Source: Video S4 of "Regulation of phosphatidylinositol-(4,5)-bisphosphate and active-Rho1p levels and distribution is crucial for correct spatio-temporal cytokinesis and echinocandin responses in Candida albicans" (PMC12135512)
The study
The authors tag proteins with fluorescent markers and film living cells of the yeast Candida albicans, comparing wild type, irs4 and inp51 deletion mutants, and wild type exposed to the antifungal caspofungin, to examine the membrane lipid PI(4,5)P2, the small GTPase Rho1p and cell division.

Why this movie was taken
It is the wild-type reference for the Rho1p reporter, without drug. Cells express the Rho1-binding domain of Pkc1p fused to GFP (PKC-RBD-CaGFP, green), which binds the active, GTP-bound form of Rho1p, so brighter green is read as more active Rho1p. Live confocal imaging (Nikon A1); the general protocol uses cells stuck to a glass-bottom dish in YPD medium on a heated stage. A title card opens the file. Part 4a should show yeast-form cells; part 4b is labelled "Hyphal cells". Frame interval, scale and the conditions used to induce hyphae are not stated, and no clock is visible in the frames seen.

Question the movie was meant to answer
Where in the cell is active Rho1p found, and does its distribution change as yeast and hyphal cells grow and divide?

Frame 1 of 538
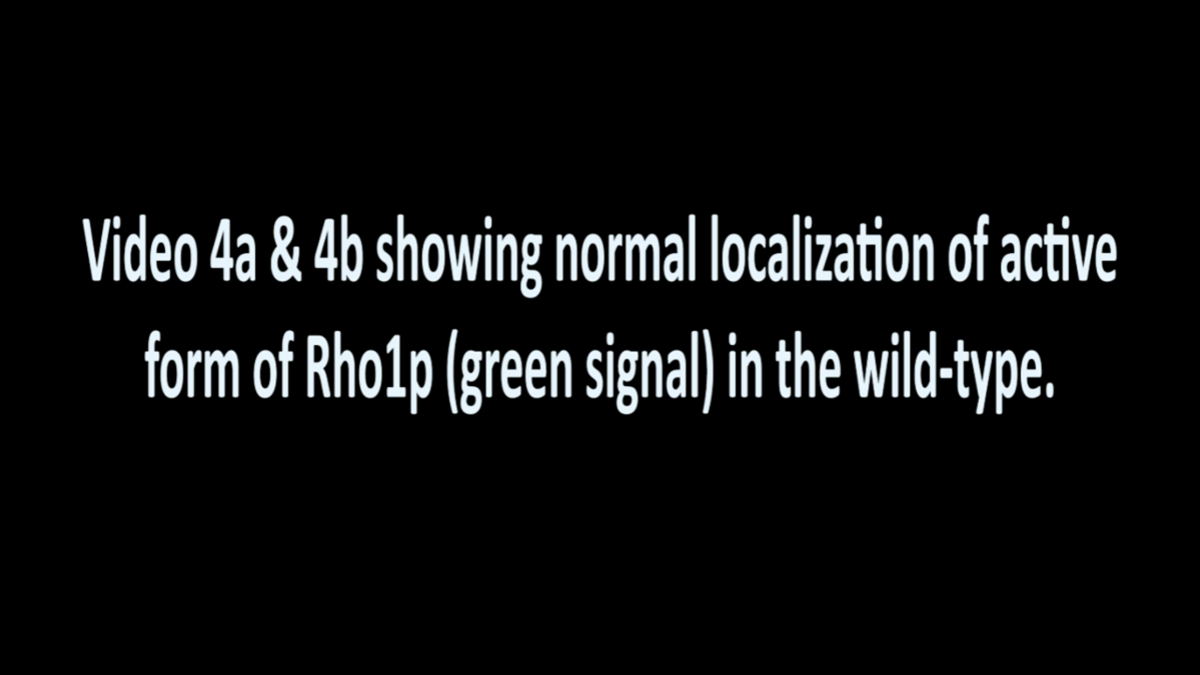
Candida albicans grows by adding membrane and wall at chosen sites, and Rho1p helps decide where. This small GTPase switches between an inactive GDP-bound form and an active GTP-bound form, driven by exchange factors and GTPase-activating proteins. In yeasts generally, active Rho1p at the plasma membrane stimulates β-1,3-glucan synthase, the enzyme caspofungin inhibits, and engages Pkc1p, which feeds the cell wall integrity pathway; it also supports actin organisation and cytokinesis. PI(4,5)P2 probably helps set where this happens, since in budding yeast it recruits the Rho1 exchange factor Rom2 to the membrane. Inp51p, a 5-phosphatase working with Irs4p, limits that lipid, hence the mutants studied alongside this wild type.

The cells carry the Rho1-binding domain of Pkc1p fused to GFP, so local enrichment of the probe reports Rho1p-GTP, although unbound probe in the cytosol and expression level also affect brightness. From other work, one would expect enrichment at growing buds, division sites and hyphal tips; the movie will test whether that distribution holds and shifts through growth and division.

No cell is visible yet: this frame is only a title card announcing "normal localization" of active Rho1p, which is the authors' claim, so the cells' state remains unknown.

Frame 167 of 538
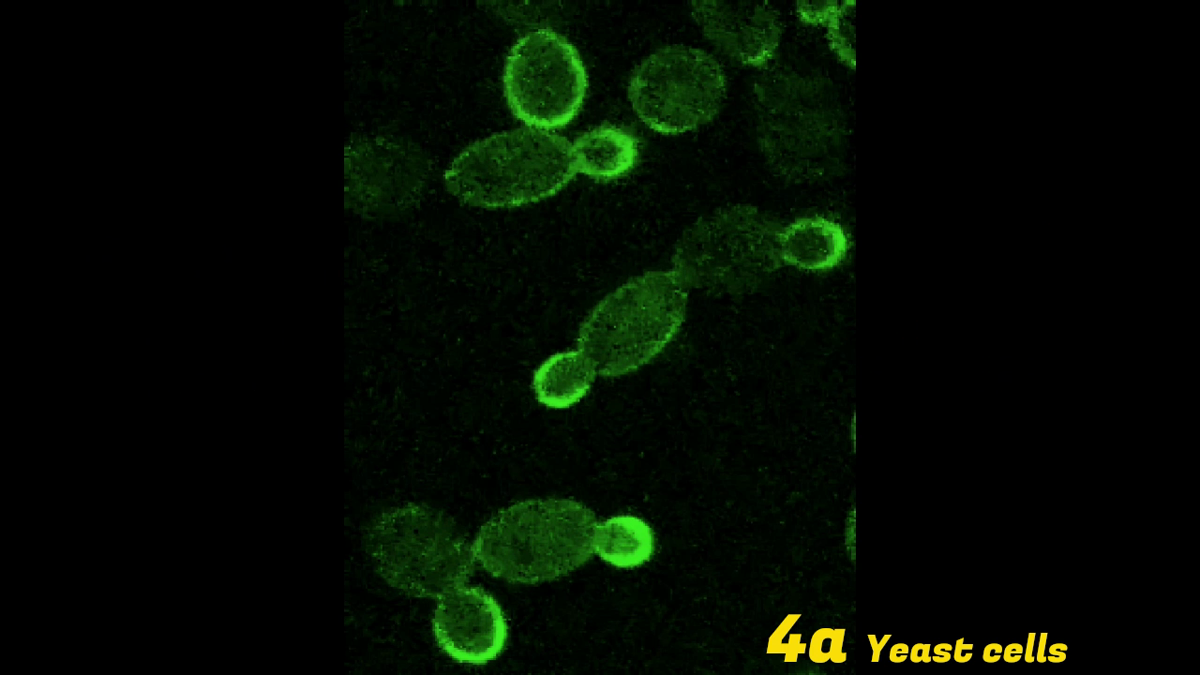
The yeast cells are budding, and active Rho1p is concentrated where each daughter is being built. In the budded pairs, the probe lines the bud cortex strongly, often as a thicker crescent at the end away from the mother, while the mothers keep only a thin, patchy rim over diffuse, probably unbound, cytosolic probe. This fits exchange factors activating Rho1p at the growing bud membrane, where it would support glucan synthesis and actin-guided secretion as new wall is laid down. Dim cells partly reflect focal plane, but mother and bud differ within sharply focused pairs too, and the distal bias is hard to explain by the bud's small size alone.

No bright band marks the necks, so these pairs have probably not begun cytokinesis. One oval cell without a visible bud also has a strong rim; it may be a large or recently separated daughter. As the first view of cells, this shows distribution, not yet change.

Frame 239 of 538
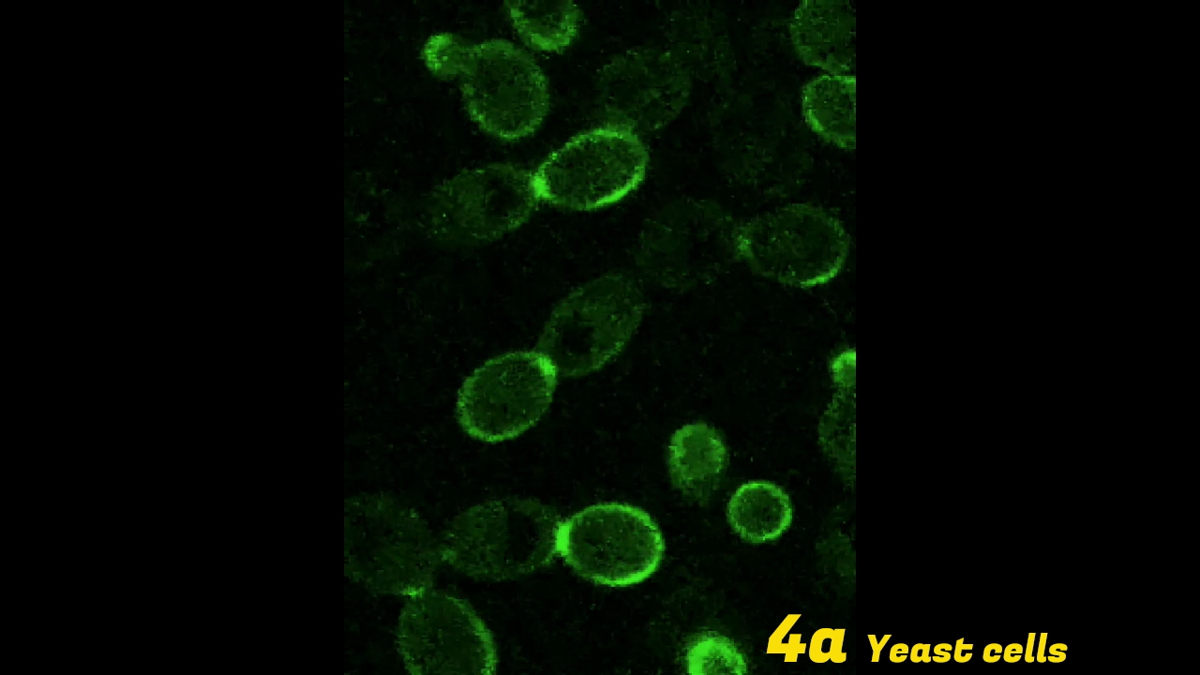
Active Rho1p has moved from bud growth to the division site. As the buds enlarged almost to mother size, their distal crescents first spread into a more even rim, as expected when growth turns from apical to isotropic. The probe then gathered in a compact patch at the neck while the daughters kept part of their rim. The pair with the larger bud at the start did this first and the others followed, so the shift seems to track cell-cycle stage. In budding yeast, Rho1p at the neck supports actomyosin ring assembly and later septum synthesis; that is probably what is starting here, although two apposed membranes could add some brightness. No pair has visibly separated.

The oval cell whose rim was strong without a bud has now budded: its rim faded as the new bud emerged enriched in probe. Active Rho1p or its activators were probably redeployed to that site, though focus may contribute to the fading.

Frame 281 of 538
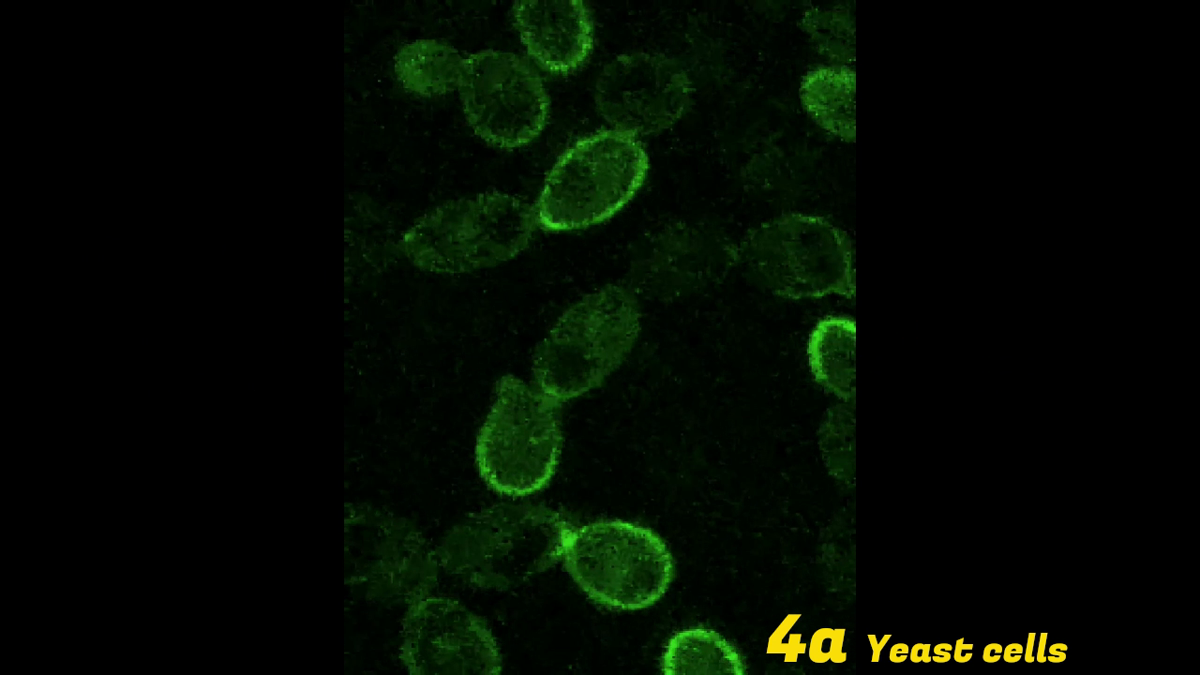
The dividing pairs are completing cytokinesis, and active Rho1p is leaving their necks in roughly the order it arrived. The right-hand pair's band has already faded as the interval opens, the middle pair's patch goes next, the upper pair's follows, and the lowest pair still keeps a spot. In the middle and right-hand pairs an arc of probe then appears on the mother's side of the contact, where the earlier patch had lain mainly with the daughter. In budding yeast the Rho1 exchange factor Rom2 repolarises to either side of the neck before separation (PMC4038553), so this may be late Rho1p activation for finishing the septum on both faces. The middle daughter meanwhile swings to meet its mother at an angle, and the upper pair also bends. This hinging probably means the septum has been made and is being digested unevenly, although the pairs still touch and the septum itself is not labelled.

The middle daughter now bulges beside its birth site, apparently a new bud, with only modest probe there and its strongest rim opposite the bulge, so redeployment is incomplete. The right-hand daughter's far end gathers probe and draws into a corner at the edge of the view, too little to call a bud. The youngest bud has enlarged but its probe looks more diffuse, possibly because of focus. The two small isolated cells drifted out of focus.

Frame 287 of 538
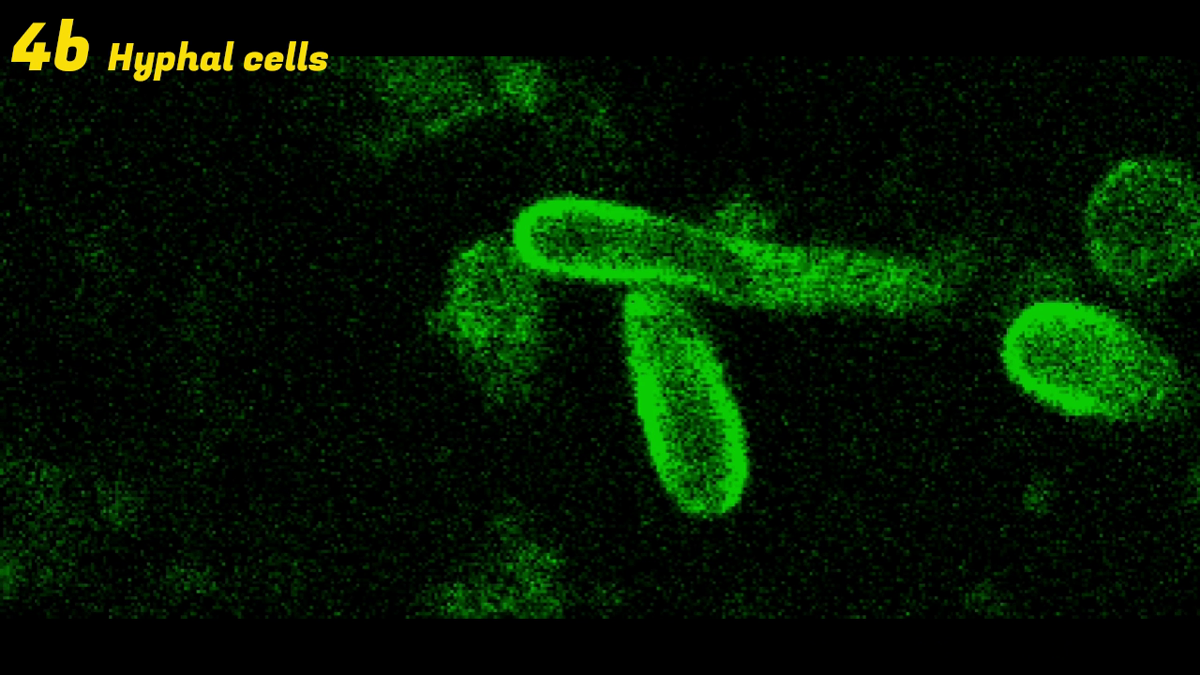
The movie now cuts to a different set of cells, induced to form hyphae, so this is a new starting point and not a transformation of the yeast cells. *Candida* hyphae grow by sending secretory vesicles to the apex, and work on other reporters has found PI(4,5)P2 enriched toward that tip. Active Rho1p seems to follow a similar bias: in the horizontal filament the probe forms a continuous strong cortex around one rounded end, probably the growing tip, and weakens farther back. The short cell at the right has a similar cap. Part of this gradient may be focus, since both cells blur away from the bright end.

The elongated cell beneath the filament carries probe along much of its flanks, with a thinner, uneven rim at its broad end, so active Rho1p is not confined to an apical spot. Whether it is a branch or a separate germ tube is unclear. The round neighbour, possibly a mother yeast cell, has a weak rim. Growth has yet to show which ends are active.

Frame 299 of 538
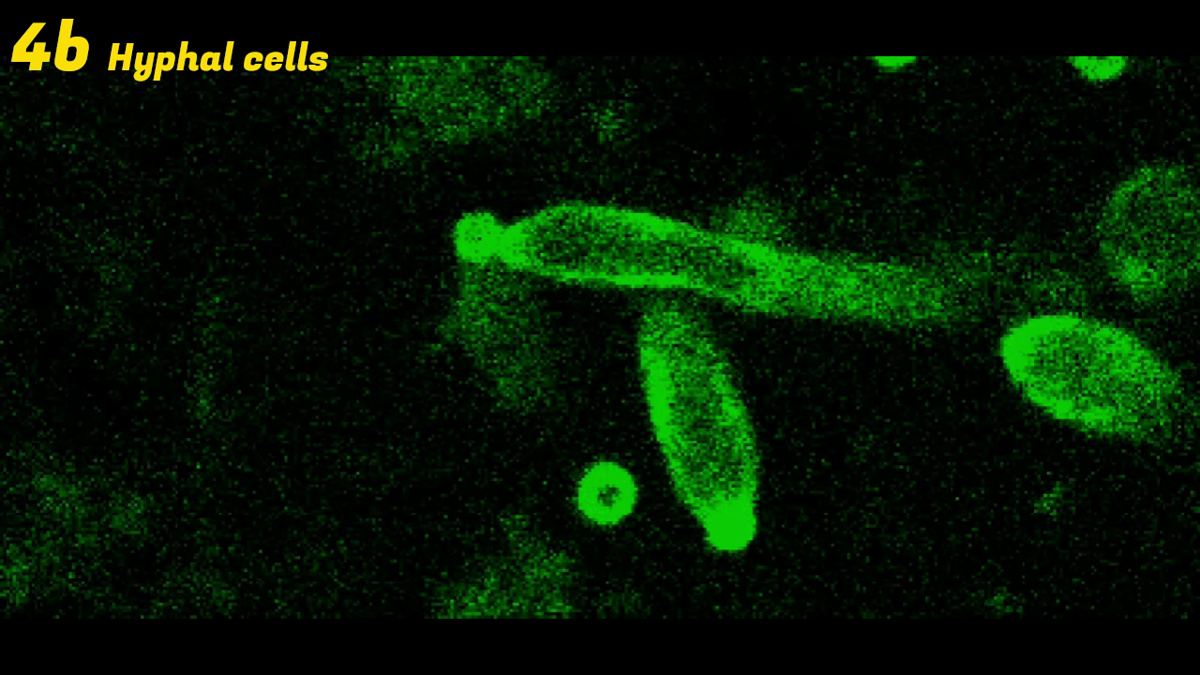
The cells are switching from a broad cortex to narrow polarised outgrowths, and active Rho1p is concentrating where these form. In the elongated cell beneath the filament, probe first gathered at the broad end opposite the filament. That end then pushed out as a narrow, almost uniformly bright tip while parts of the flanks dimmed. This is what a germ tube should look like as it starts: exchange factors probably activate Rho1p locally, supporting wall synthesis and actin-guided secretion there. The tip's small width adds some brightness, but the enrichment preceded most of the protrusion.

A bright knob has also appeared beside the filament's rounded end, which now tapers toward it. The knob first looked like a cap on the blurred neighbour, so its parent is uncertain. The new ring near the lower cell is probably another hypha crossing the focal plane, its probe at the cortex.

The rounded end I called a growing tip now looks more like part of a parent cell than an established hyphal apex.

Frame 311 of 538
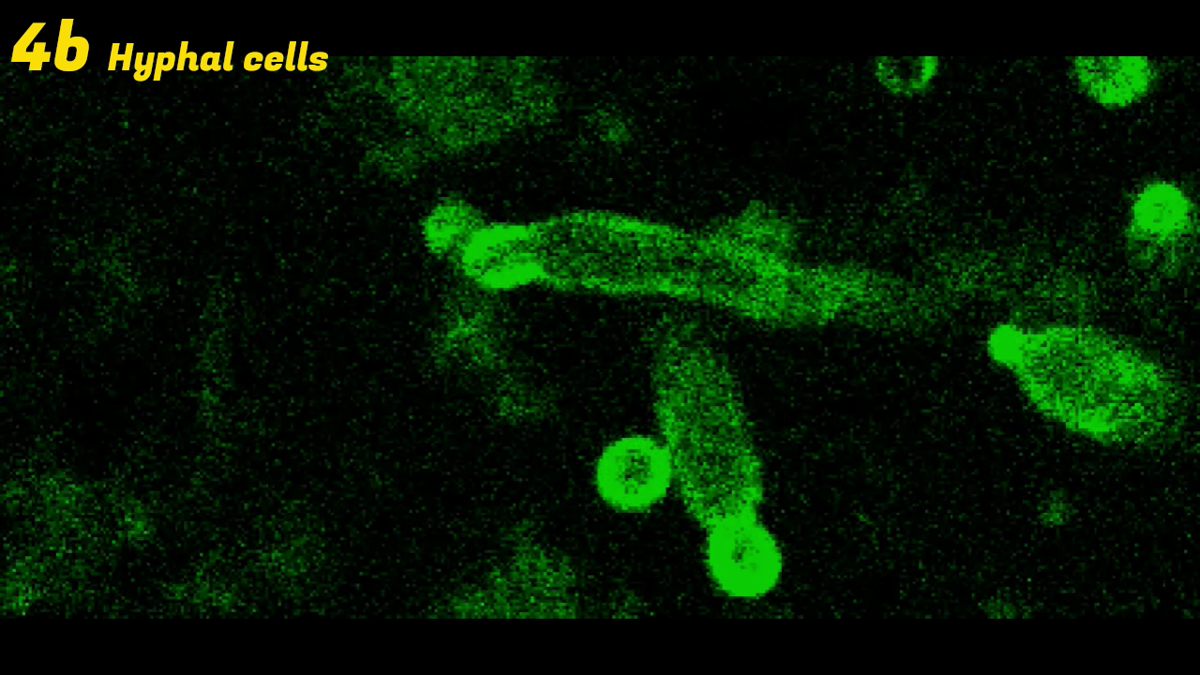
The elongated cells are shifting active Rho1p from their own cortex into new daughters. The lower cell's outgrowth has swollen from a narrow tip into a rounded compartment with a pinched base, first almost filled with probe and now showing a bright rim around a dimmer centre. Meanwhile, the parent's strong flank signal fell to a faint haze. Local Rho1p activation is probably supporting wall and membrane growth there, although slight defocus may exaggerate the parent's loss.

Two other cells repeat the sequence. The right-hand cell's cap narrowed to its end, then a small bright knob emerged there. The weak-rimmed round cell above it gathered probe over one side, and a bright ball, probably its bud, then stood out as the round cell itself sank from focus. Enrichment again preceded protrusion.

My germ-tube reading now looks less secure: the pinched base is more typical of a bud or pseudohyphal daughter, unless a tube is turning out of focus. The nearby ring has enlarged and now touches the lower cell, so it may be a lateral bud rather than a crossing hypha. The filament's end has also put out a short, narrow lobe with a thick cap of probe, as the adjacent knob blurred, leaving their connection unresolved.

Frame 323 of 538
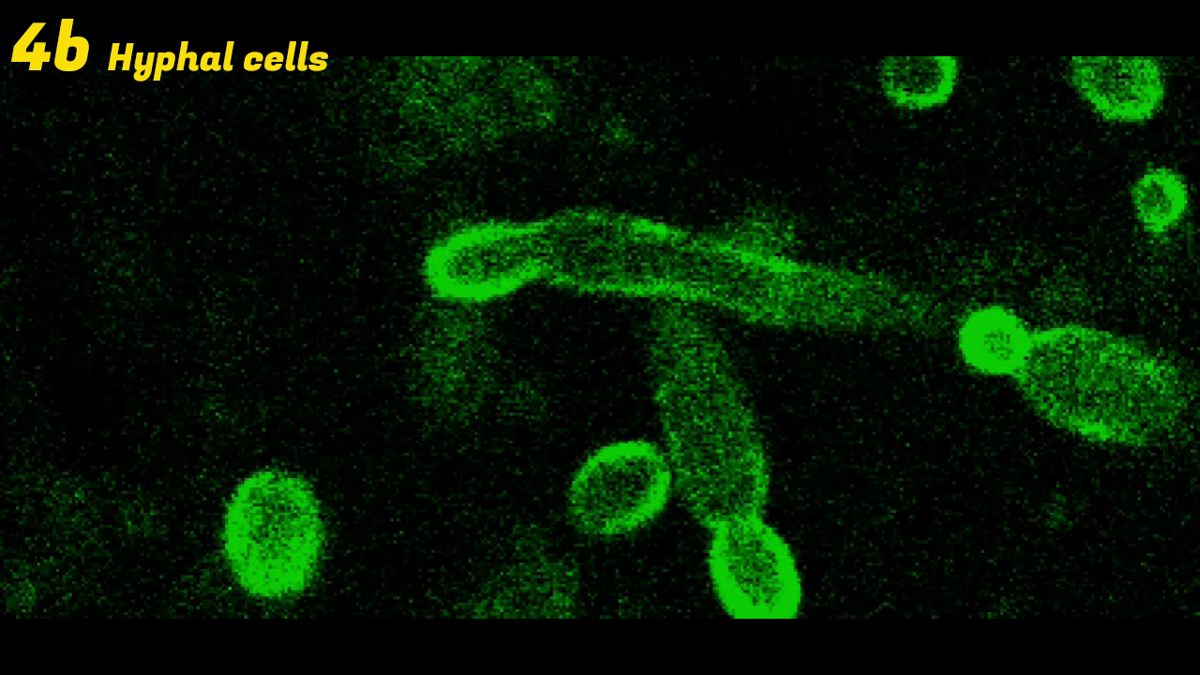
The new daughters are expanding, and active Rho1p is spreading from a near-solid signal in each small bud into a cortical rim. The lower daughter has lengthened from a round compartment to an oval with a dimmer centre, while the right-hand knob has swollen into a round bud that is only beginning to clear. Part of this clearing is geometric, since a larger bud separates its membrane from its cytosol, and the brightest signal is clipped, which exaggerates how full the small buds looked. Both rims stay stronger than their mothers', so Rho1p activation probably still favours growing membrane. Neither neck carries a distinct band.

The filament's lobe has advanced as a narrow outgrowth with probe strongest around its tip, set off from the older rounded end by a constriction. It is therefore probably a new daughter compartment growing apically from the parental end, not the continuation of an existing hyphal tip. The adjacent knob is no longer visible, its relation to this lobe unresolved.

The ring beside the lower cell vanished, then returned as an oval with a thinner rim, so it moves through focus and its attachment is doubtful. The new lower-left cell likewise came into focus.

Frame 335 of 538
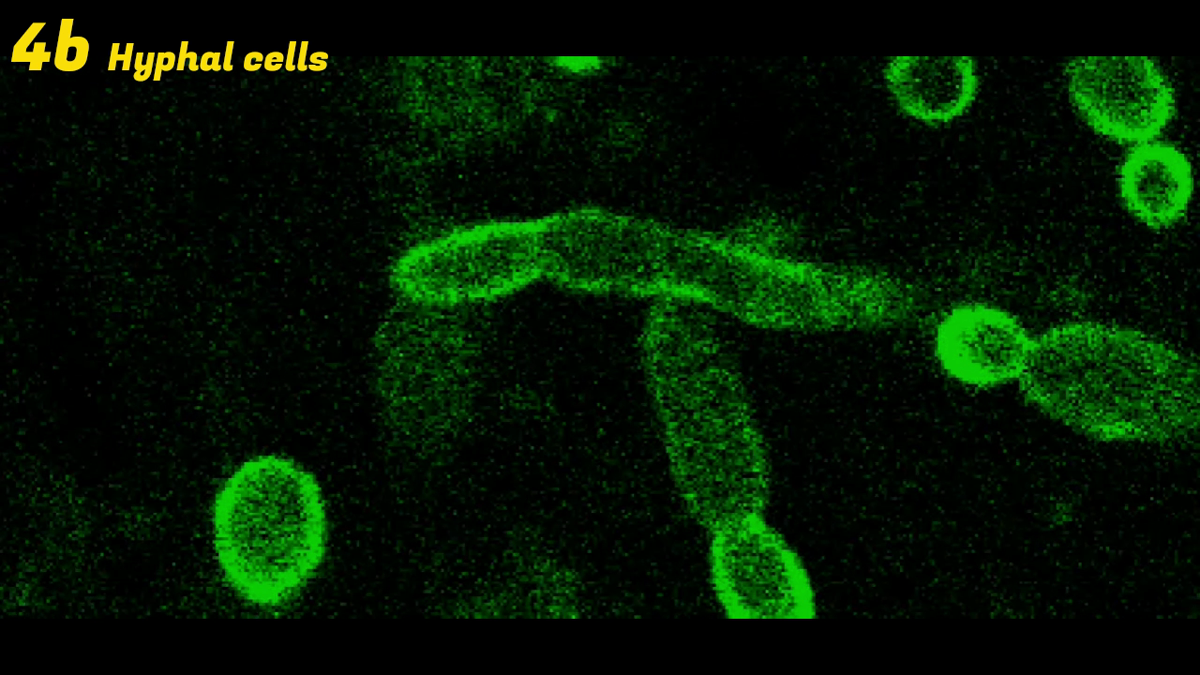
The buds keep enlarging with active Rho1p biased toward their far ends, while the filament's lobe seems to be relaxing its apical focus. The right-hand bud has swollen and its centre has cleared, but its probe forms a thick crescent away from the mother and only a thin rim near the neck. Because size alone would clear a bud evenly, this asymmetry suggests Rho1p is still being activated preferentially at the distal membrane, where wall is probably being added.

The filament's lobe has lengthened, yet its thick tip cap has thinned into a more even cortex. That resembles the yeast buds' spread from apical to broader growth more than the sustained apex of a true hypha, although tilt out of focus could contribute.

At the upper right, the bud that arose from the round cell has enlarged into a bright ring whose centre has cleared. It now touches a larger cell on its far side, probably a neighbour it has grown against and not its mother, which lies out of focus at the other end. The ring beside the lower cell disappeared while that cell stayed visible, which weakens my lateral-bud reading.

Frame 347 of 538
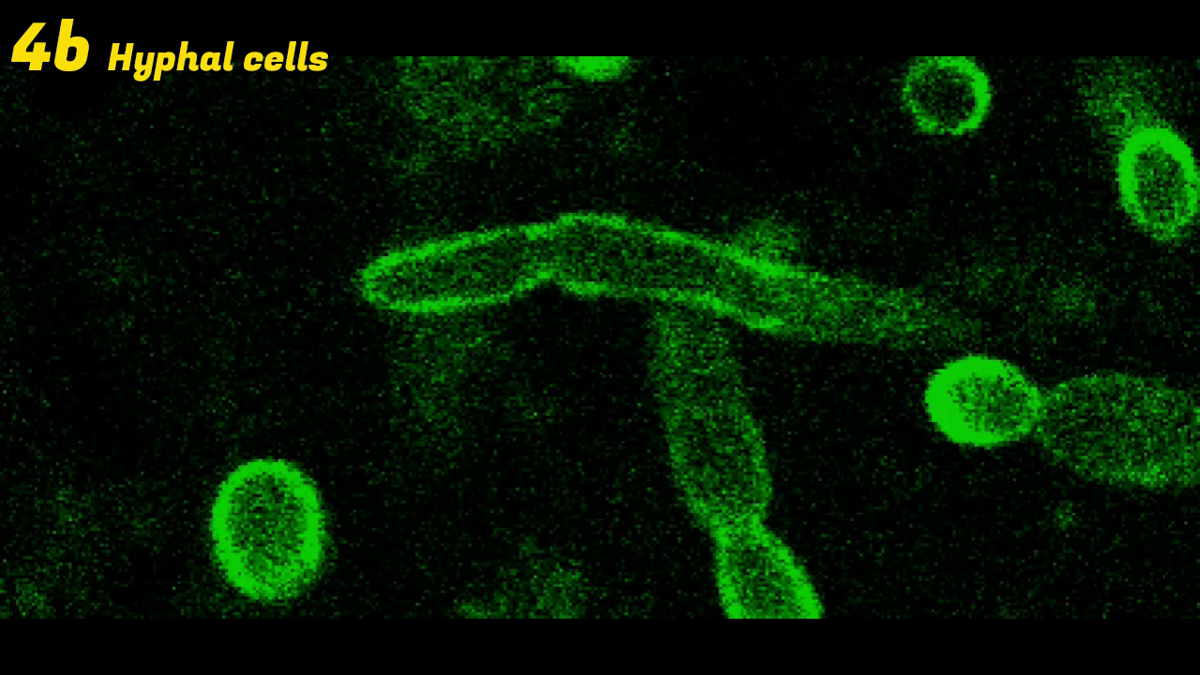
The filament's lobe is still growing from its end, even though active Rho1p is no longer confined to a thick apical cap. Its tip advanced while the constriction with the parent stayed almost in place, and the lobe did not widen, so new surface is probably being added mainly at or near the tip. That weakens my suggestion that it was turning to broader growth. The probe now lines tip and flanks almost evenly, so this probe alone does not mark where the lobe extends. No bright band crosses the constriction, giving no sign of Rho1p-dependent septation there yet.

The right-hand bud shows a clearer bias: it enlarged into an oval but kept its thick distal crescent, consistent with continued local Rho1p activation. The upper-right bud lengthened too, with strong probe around most of its rim. The spot where it touches the neighbouring cell brightened briefly, probably because two rims were pressed together, and faded as that neighbour blurred; this is not a division band. The solitary lower-left cell hardly changed, showing that a strong cortical rim can persist without visible budding.

